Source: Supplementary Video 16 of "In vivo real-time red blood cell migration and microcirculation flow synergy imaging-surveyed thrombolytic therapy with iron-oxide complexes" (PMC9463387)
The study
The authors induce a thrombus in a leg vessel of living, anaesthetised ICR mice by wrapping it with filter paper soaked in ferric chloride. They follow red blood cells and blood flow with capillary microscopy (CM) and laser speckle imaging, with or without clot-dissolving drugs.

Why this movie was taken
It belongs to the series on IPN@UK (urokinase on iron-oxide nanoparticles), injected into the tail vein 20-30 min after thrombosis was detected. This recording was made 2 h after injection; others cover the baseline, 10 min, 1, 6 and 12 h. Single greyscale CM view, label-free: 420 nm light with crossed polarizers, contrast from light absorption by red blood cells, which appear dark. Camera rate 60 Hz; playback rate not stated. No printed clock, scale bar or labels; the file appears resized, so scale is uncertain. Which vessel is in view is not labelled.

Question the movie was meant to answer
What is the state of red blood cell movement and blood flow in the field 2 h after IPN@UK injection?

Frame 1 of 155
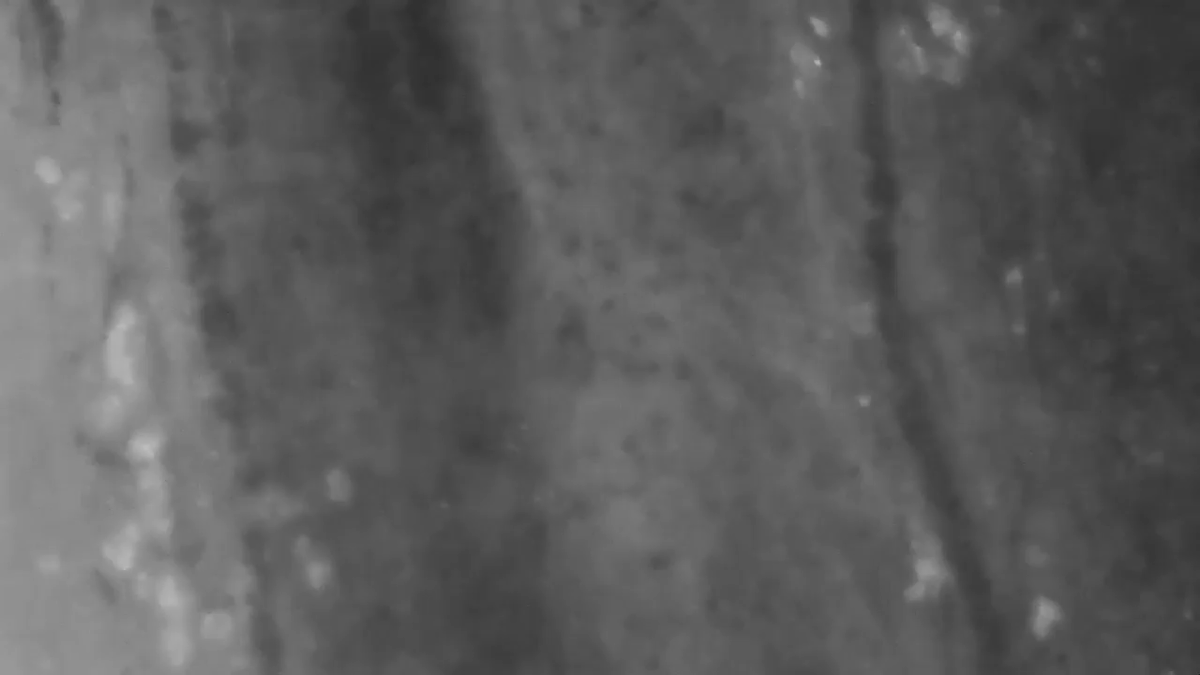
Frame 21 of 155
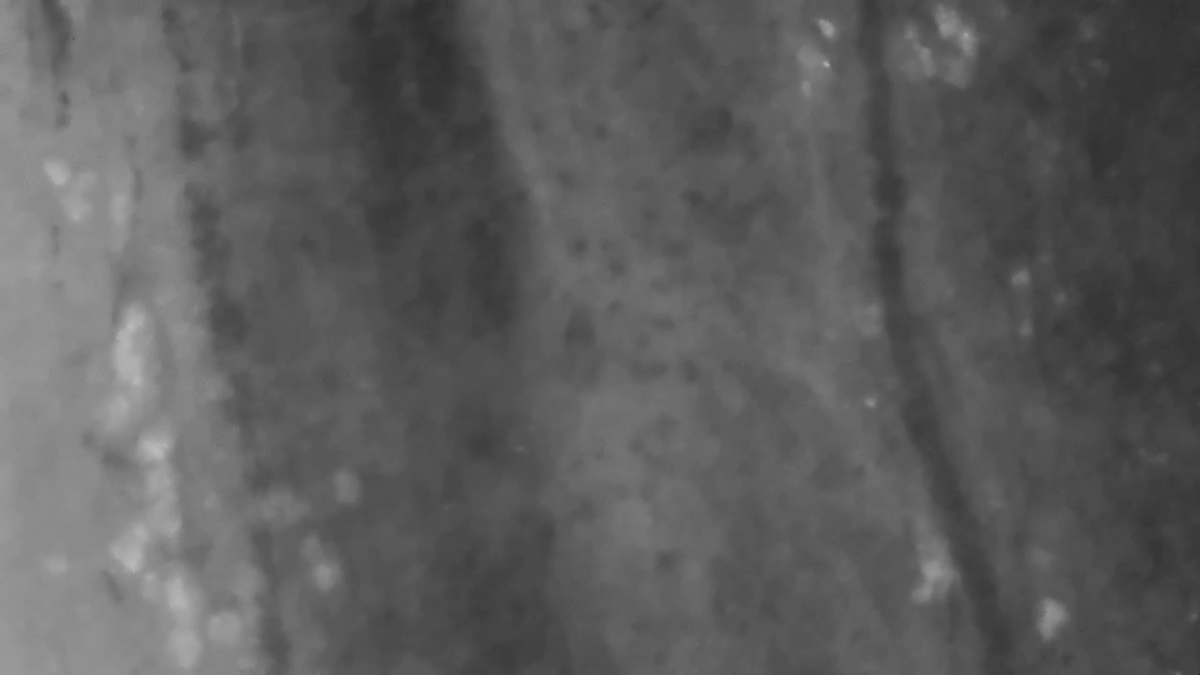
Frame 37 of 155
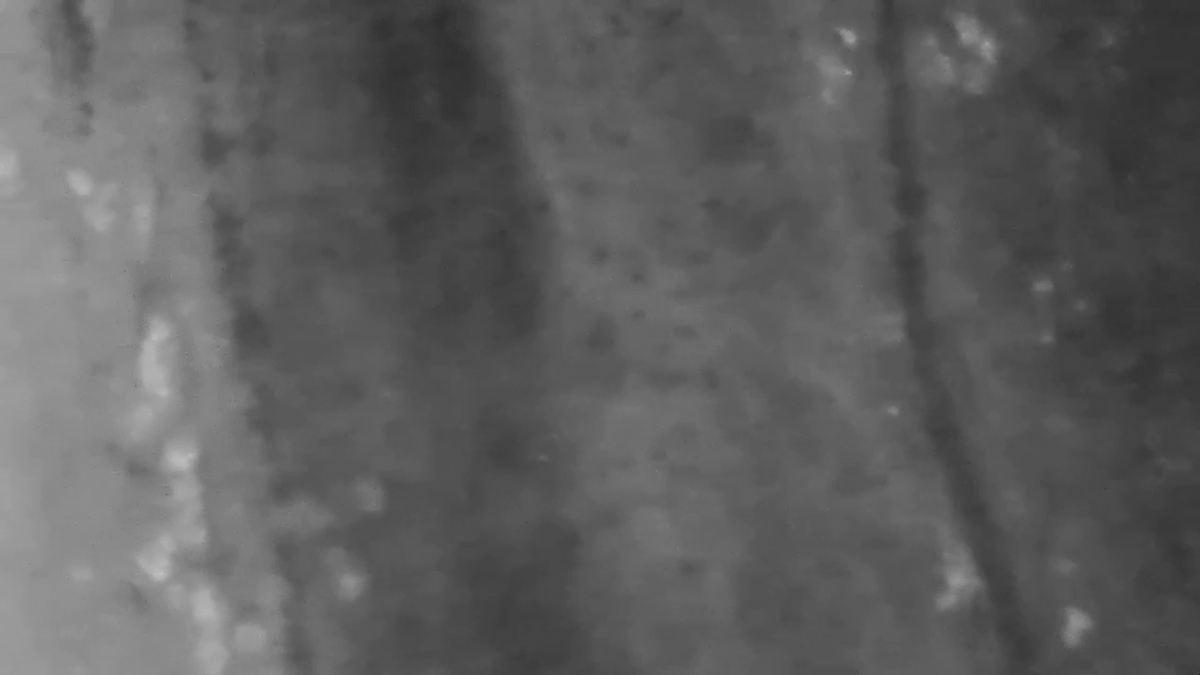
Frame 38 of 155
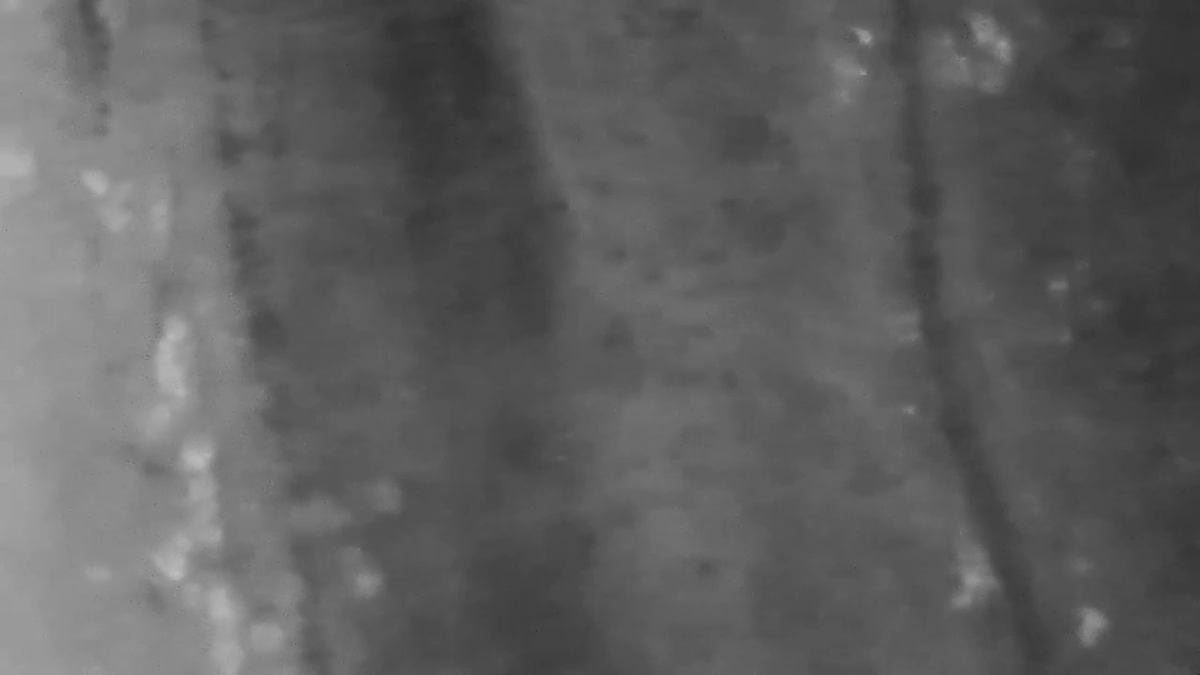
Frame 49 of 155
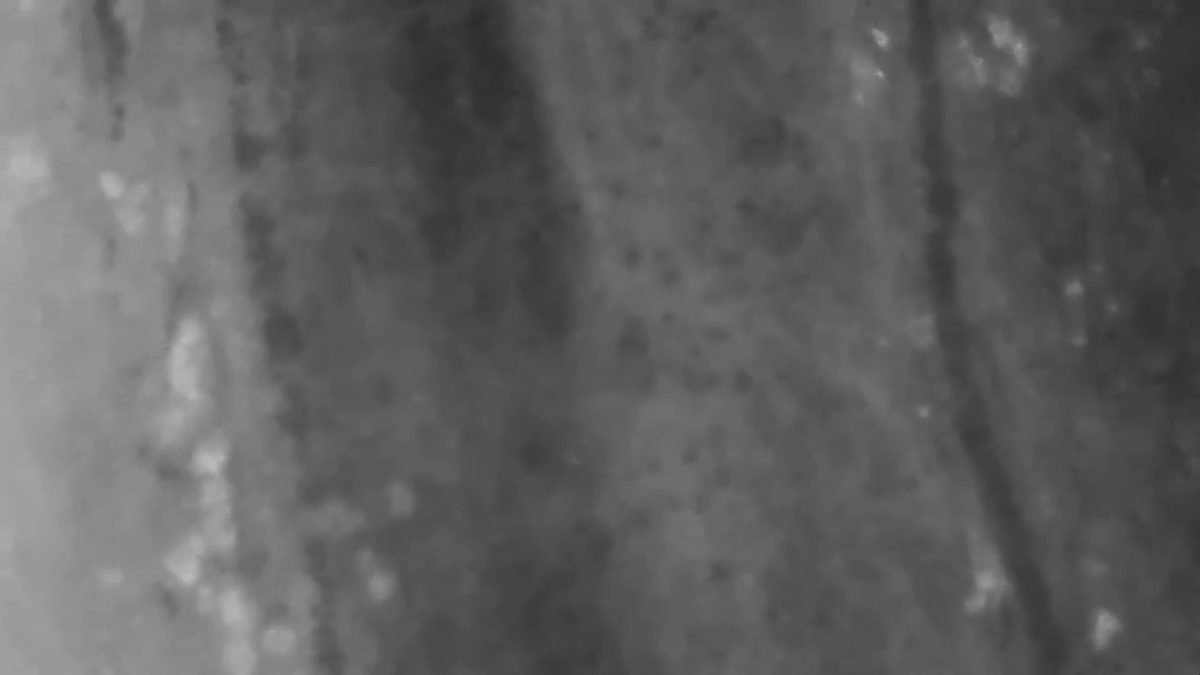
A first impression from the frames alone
The 2 h and 6 h files share footage, so one time label is probably wrong. The comparison recorded in the summary found that the clip labelled 6 h contains the first 82 frames of this one, preceded by 42 others. This cannot be seen in this movie alone. Inference: the two files come from one recording, so the series may hold no independent evidence for one of these stages. This affects any claim about the course of reperfusion.

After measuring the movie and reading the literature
Two treatment stages share the same footage
The microscope videos published as 2 hours and 6 hours after clot-dissolving treatment share 82 frames and are overlapping pieces of one short recording, so these two clips cannot show two separate stages of recovery.

Two limits first. The original camera files and timestamps cannot be examined here, so which label is wrong, and why, is untested. And I could not measure blood speed in these clips, so nothing below tests the paper's speed values.

The paper follows recovery of flow in a mouse leg after clotting and treatment with urokinase on iron-oxide particles, with a microscope clip for each stage. The 2 h and 6 h clips turn out not to be separate observations. All 82 frames that can be paired do match: frame 1 of the 2 h file is frame 43 of the 6 h file, and so on until the 6 h file ends. Fine-detail correlation is 0.991 at this lag, 0.959 one frame off, and 0.03 eighteen frames off. The best evidence is accidental. A living leg shakes unpredictably, and the shake is the same in both files: step-by-step shifts correlate at 0.998 and the path agrees within 1.2 pixels while the field wanders more than 100. A second visit hours later could not reproduce that. Neither seam shows a jump, and the parts that are not shared also match as one recording (0.78-0.84). The two files therefore appear to be overlapping trims of one 197-frame recording, about 3.3 s if frames are 60 Hz camera frames.

Of 28 pairs among eight decoded files, this is the only one that shares footage; with shift allowed it scores 0.994, and the other 27 at most 0.418. Ten further movies were not compared.

The paper does not mention it in text or supplement. Fig. 5c adds something the first reader did not have: its 2H and 6H panels show, by eye, the same field, shifted, which makes a pure upload slip less likely. Fig. 5d still plots different speeds, about 0.28 and 0.31 mm/s with touching error bars. Whether these clips gave those numbers is not stated; five mice were used per group.

The claim goes no wider than this. Two labels 4 h apart cannot both be right for one recording, so the microscope clips do not separate 2 h from 6 h. The speckle maps and photographs at the two times differ, so gradual recovery is not overturned. Pixels say nothing about intent.

The kind of error is known: a published correction describes a duplicated supplementary video (PMC9341042), and shifted overlapping panels are surveyed in PMC4941872. Only this instance is new. It matters to anyone reusing the data but is not a biological finding.

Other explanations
1. Same field filmed again 4 h later. Against: 82 of 82 pairs match in jitter and detail; the 12 h clip, with similar landmarks by eye, reaches only 0.289 against the 2 h file even with shift allowed. Note that a few 12 h patches match better (maximum 0.53-0.73) than 1 h patches do (0.50-0.54), so the 12 h clip may partly show the same place. <1%.
2. Upload-only mix-up, correct author data. For: the publisher list titles both mmc18 and mmc19 'Video S17'. Against: Fig. 5c 6H shows the field of the 2 h clip; and Fig. 5c 12H matches mmc19 by eye, so the files are not simply shifted by one. About 15%.
3. Decoding fault in this task. Against: different trims, separately encoded pixels, and Fig. 5c shows the same field. <1%.
4. Both labels wrong. Not excluded, about 10% (overlaps with the other causes).
5. Deliberate reuse. Not testable from pixels.

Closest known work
Nearest: PMC9341042 (opened), a correction stating that supplementary video 9 was mistakenly duplicated as video 10. Same: one clip stands for two conditions. Differs: one video duplicated as another, other study, corrected by its authors; here the overlap is partial, between two treatment times, and probably reaches a figure.
PMC4941872 (opened at passages): survey of 20,621 papers, 3.8% with problematic figures; its category II includes shifted overlapping views shown as different conditions. Same kind as Fig. 5c 2H/6H; differs in covering still images.
PMC9463387 (source, opened): silent. No correction to it found in PMC; PubPeer and the publisher site could not be searched.
What is left as new: only this specific instance.

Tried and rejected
Exact frame hashes: none shared, uninformative after separate encoding.
Speed from kymographs along the right-hand vessel and in the broad dark band: peak at zero displacement in all three thirds. Not evidence of no flow: fixed background and residual jitter dominate and there is no positive control.
Assigning Fig. 5c panels to exact frames: figure pixels were not loadable and crops are arbitrary. By eye the 2H panel shows an edge clump that enters the field late in the 2 h file (about frame 67 on); too coarse to rely on.
The unshifted all-pairs test could miss a drifted match, so it was repeated allowing shift, with a positive control; same result.
My first wording that the 12 h clip matches 'no better than an unrelated field' was dropped: true of the median, not of the best patches.

